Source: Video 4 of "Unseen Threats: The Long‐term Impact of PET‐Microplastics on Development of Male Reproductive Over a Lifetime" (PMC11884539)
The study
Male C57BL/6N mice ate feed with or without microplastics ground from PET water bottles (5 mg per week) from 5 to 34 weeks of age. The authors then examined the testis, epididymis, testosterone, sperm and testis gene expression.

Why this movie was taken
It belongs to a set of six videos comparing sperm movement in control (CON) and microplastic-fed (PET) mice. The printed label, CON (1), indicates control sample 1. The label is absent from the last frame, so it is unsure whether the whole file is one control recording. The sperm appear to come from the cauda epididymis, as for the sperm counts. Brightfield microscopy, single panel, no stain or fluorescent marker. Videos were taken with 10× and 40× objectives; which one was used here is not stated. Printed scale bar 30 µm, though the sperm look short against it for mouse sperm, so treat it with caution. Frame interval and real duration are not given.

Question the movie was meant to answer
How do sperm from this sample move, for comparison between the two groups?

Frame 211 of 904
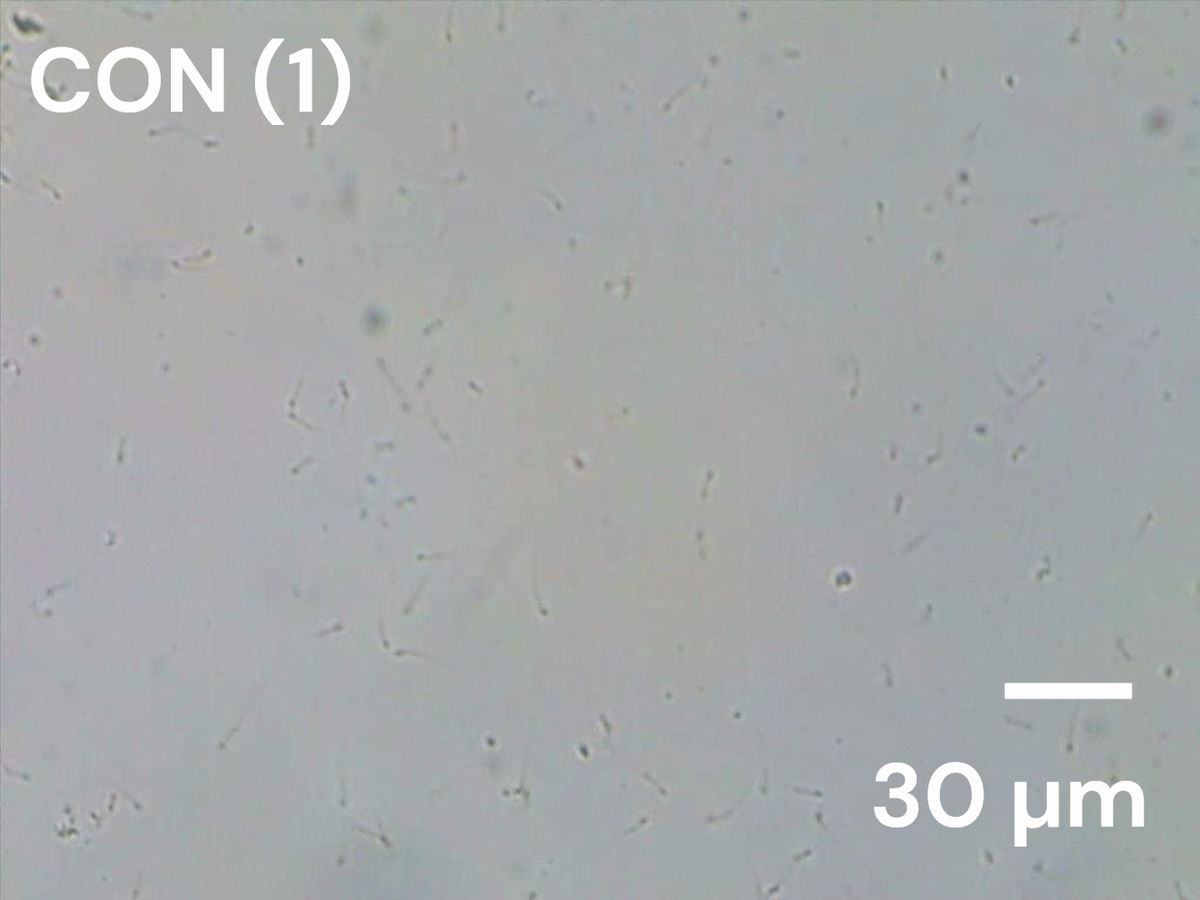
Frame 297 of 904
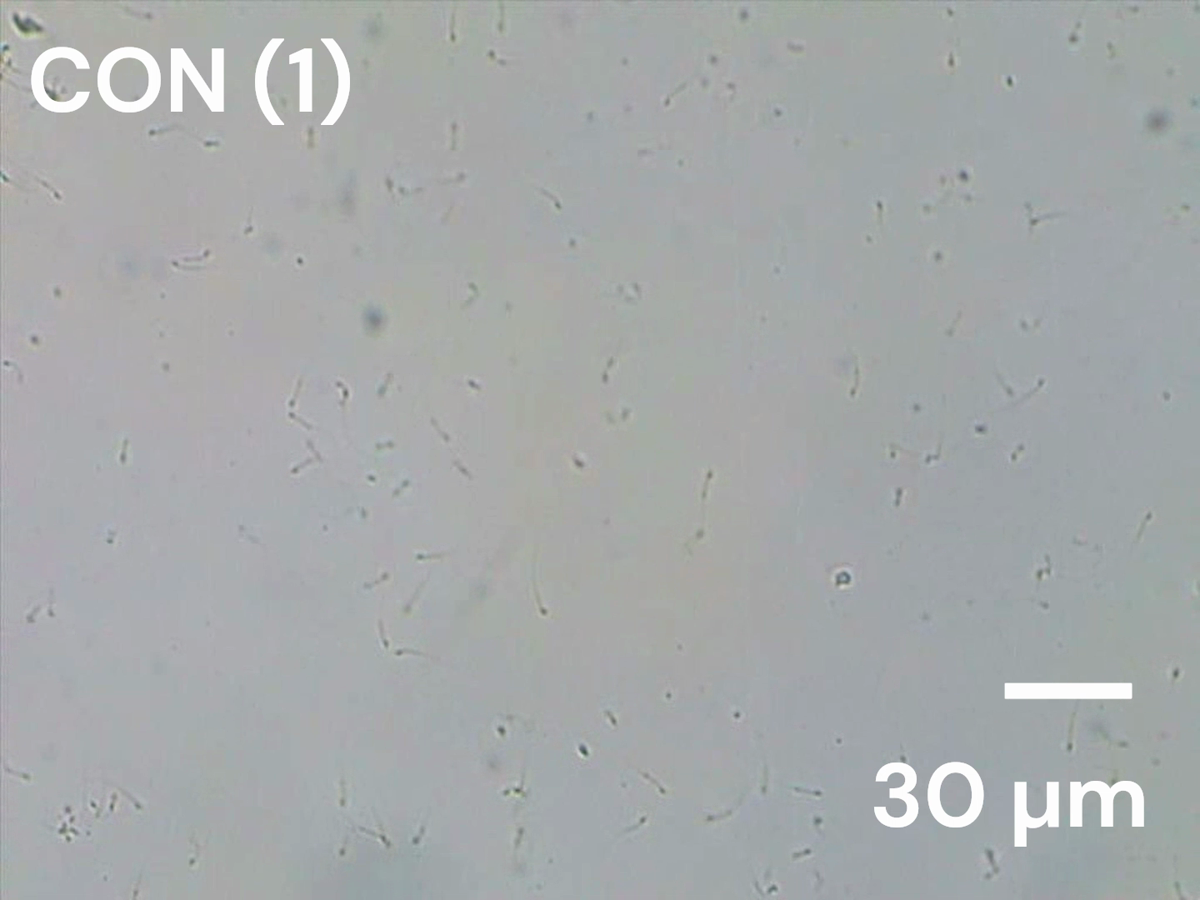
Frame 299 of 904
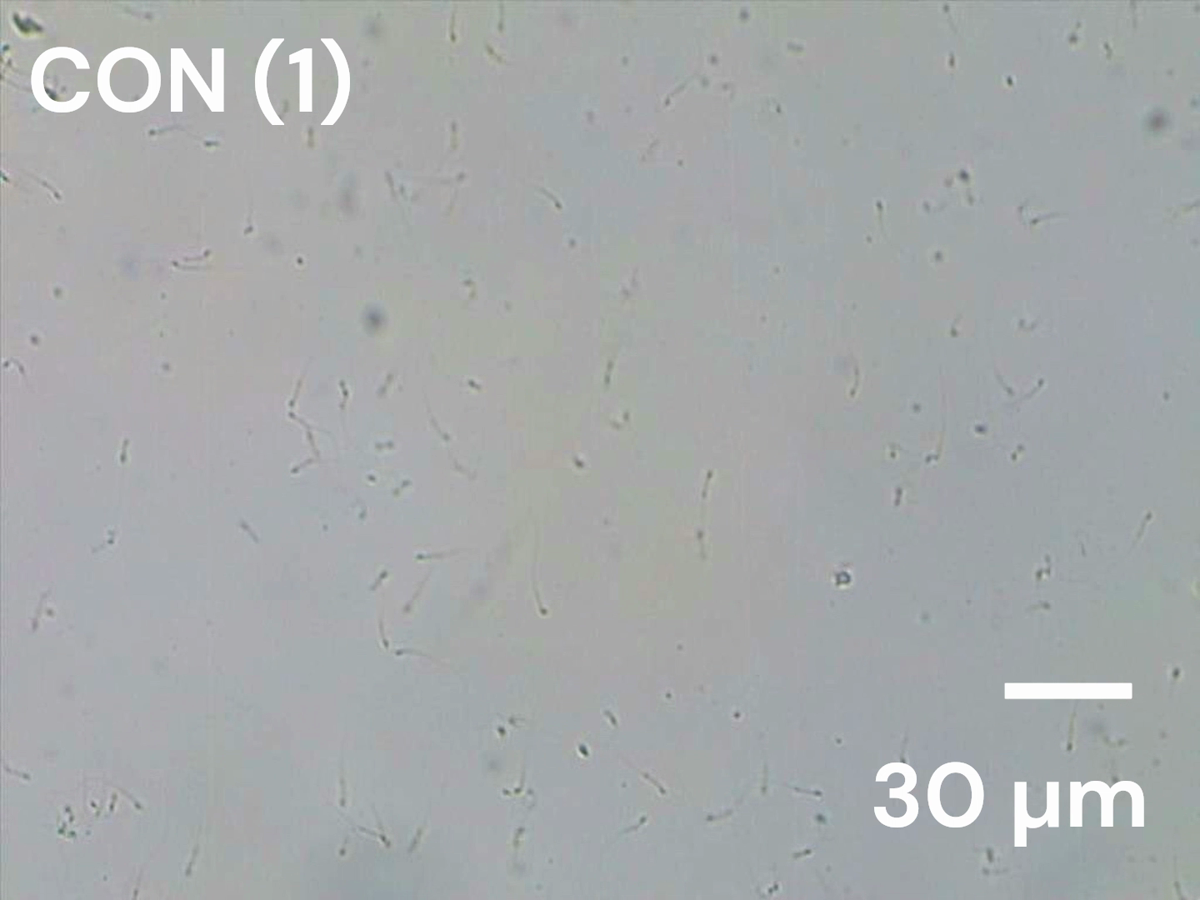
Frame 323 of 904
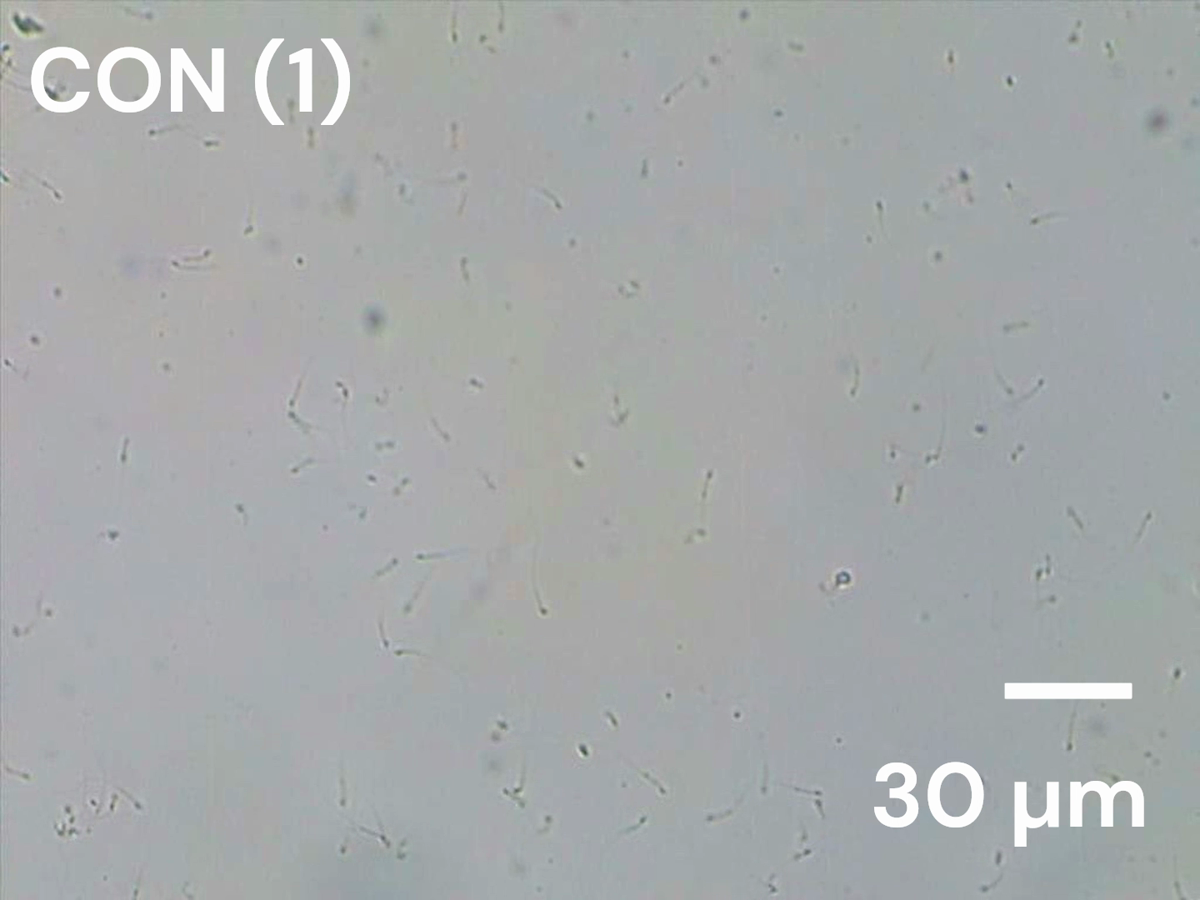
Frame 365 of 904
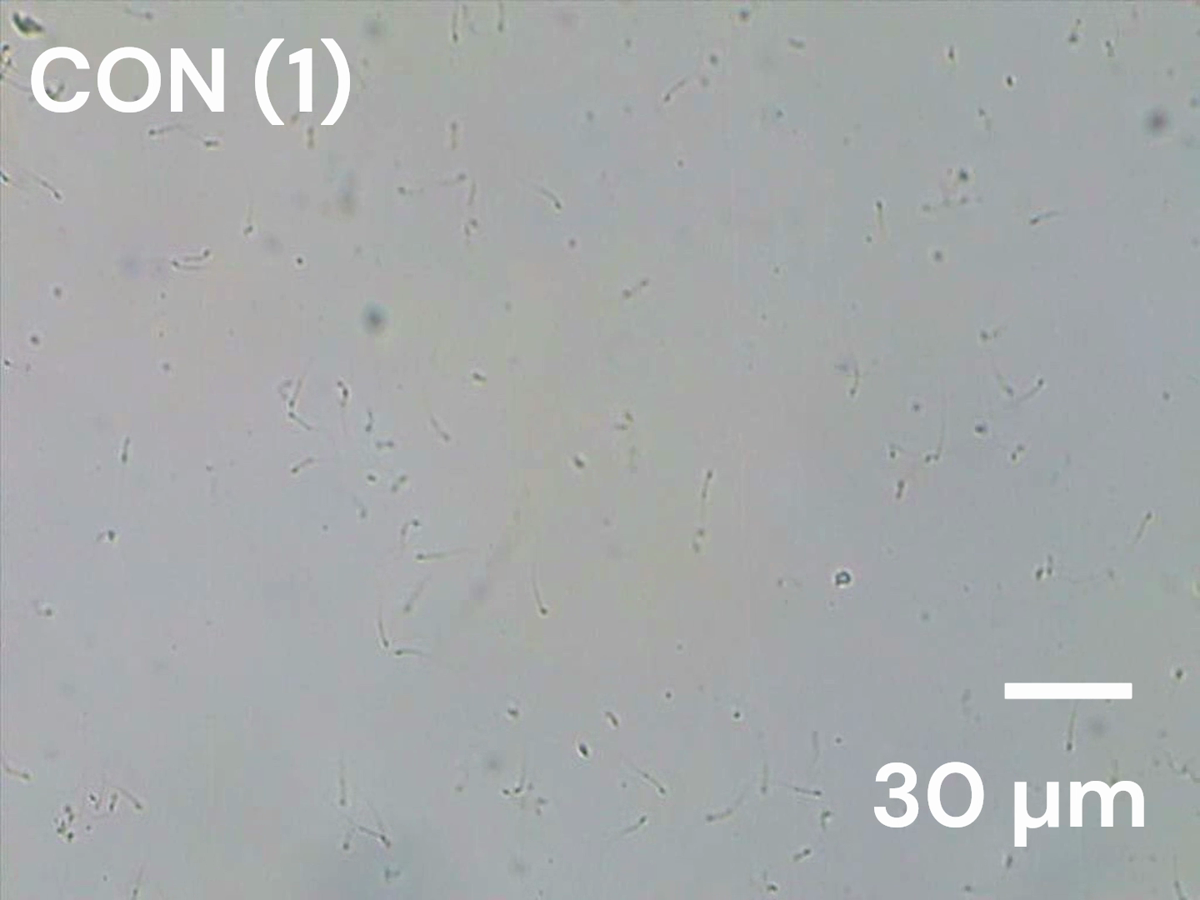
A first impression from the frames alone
A sperm that seems to beat in place creeps intermittently, across or against the drift of stiff cells. Across the close-ups this cell is almost still from about 211 to 365. It then shifts down and to the right by roughly two visible body lengths by about 619, and is slow again afterwards. The stiff sliding sperm move mainly upward over the same period, so the current does not explain the creep. A firmly tethered cell should not relocate. A very tight turning path with slow net drift, or a weak hold that slips repeatedly, would fit (inference). Before the overlap at about 207-211, the beating cell at this site moved up and to the left. Either the creep reversed at the encounter or the two cells exchanged roles.

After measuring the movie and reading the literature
Sperm beating "in place" probably swims slowly
One mouse sperm that looks pinned while it bends deeply in fact travels steadily for part of the movie, against a weak drift, which fits slow swimming better than a hold that slips in large steps, although very small slips cannot be excluded.

First, what could not be tested: whether this sperm touches the glass, which of its ends is the head, and how fast it beats. One cell carries the finding here, and one similar cell was found in 3 independent other recordings.

The observation holds. A sperm just above the centre bends deeply and looks fixed, but its apparent pivot moves 17 px over frames 211-365, 73 px over 365-619 and 15 px net over 619-895. A track without hand-placed anchors agrees, giving 67 px for the main move. Drift does not explain it: 172 of 203 long tracks are stationary and this is the only long track with a large downward move. A beating neighbour shows what a tether looks like: its rear dot stays within a few pixels while the body sweeps most of a circle.

The suggested repeated slipping is only partly tested. From 365 to 619 none of 11 twenty-frame steps stalled. Simulated slips every 40 or 80 frames would have produced stalls and more scatter, so large slips are excluded there. Slips every 20 frames, about 5 px each, look nearly the same as steady motion. Smooth sliding also remains open.

I favour slow swimming at about 60%. In PET(1) a similar cell advances with its dark end leading and a faint tail behind, and it travels within 45 degrees of its axis in 8 of 9 windows, although 92 of 448 frames were lost and a nearby particle also moved slightly the same way. In the main movie the agreement is weaker: 13 of 18 windows, with 4 more than 90 degrees off. During the main move the axis swung 94 degrees while the direction of travel varied by only 33, and a fixed direction fits better. The body therefore did not visibly steer the path. The reversal around the encounter is unexplained, and since two cells overlap fully at 209-239, an exchange of identity is still possible.

The paper reports only lower movement in microplastic-fed mice; Figure 4G shows stills and counts. The nearest known work, PMC4354980, already describes slow, deeply bending and transiently tethered mouse sperm in one field. What remains new is a small uncalibrated example.

The by-product matters more: videos labelled CON(1), CON(2) and CON(3) match at 8 of 8 sampled frames. They are one recording, so they cannot serve as three controls. The cause is unknown and may be a simple file mistake.

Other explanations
1. Small frequent slips, or continuous sliding contact with the glass: about 30%. Slips every 20 frames (about 5 px) overlap the data (0 stalls, maximum 8.7 px; scatter 2.0 px against 2.1-2.6 simulated), so they are only slightly disfavoured. For: stalls at 297-365 and after 619; travel direction not following the axis. Large slips (every 40-80 frames) are excluded over 365-619 only.
2. Tight turning path with closed loops: about 5%. No loop seen; axis turns about 200 degrees and partly back.
3. Passive drift or stage motion: <2% for the downward move. Some other or mixed cause: about 3%.
4. Exchange of identity at 185-255 (separate question): about 25%. Against: newcomer and leaver move about 1.6 and 1.3 px/frame by eye, far faster than the resident; axis 48 degrees before, 30 after. For: complete overlap at 209-239. The 259-895 track does not depend on it.
5. Rheotaxis: not testable; 1 cell here and no flow measurement at its depth.

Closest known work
PMC4354980 (opened in passages): nearest. Mouse sperm that swim freely, spin on a tether, attach briefly and release coexist in one field; hyperactivated cells progress slowly (27 um/s on a 135 um/s path); headings change spontaneously. Differs: calibrated high-speed imaging; no slow crawl against a drift in the passages read. Left as new: only one (plus one PET) uncalibrated example of slow progress against drift. PMC5134015 (opened in passages): model of hyperactivated sperm tugging on an adhesive surface; fits the slipping rival. PMC5680276 (not opened, abstract): tethered human sperm rotate, like the lower control cell. PMC4031982 (not opened, abstract): mammalian sperm rheotaxis.

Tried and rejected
Whole-cell centroid track: biased by bending and by the second cell. Anchored rear-dot track: anchors could hide steps, so repeated without anchors and with simulated slips. The plot in a check was median-smoothed and is no longer used as evidence against steps. Steering by turning: my earlier claim that turning explains the reversal was dropped after a check. Beat frequency not attempted. No um/s given: the printed bar (about 127 px for 30 um) makes the head-to-rear-dot span about 5-6 um, too short for mouse head plus midpiece. A check returned no output; rerun as a check.

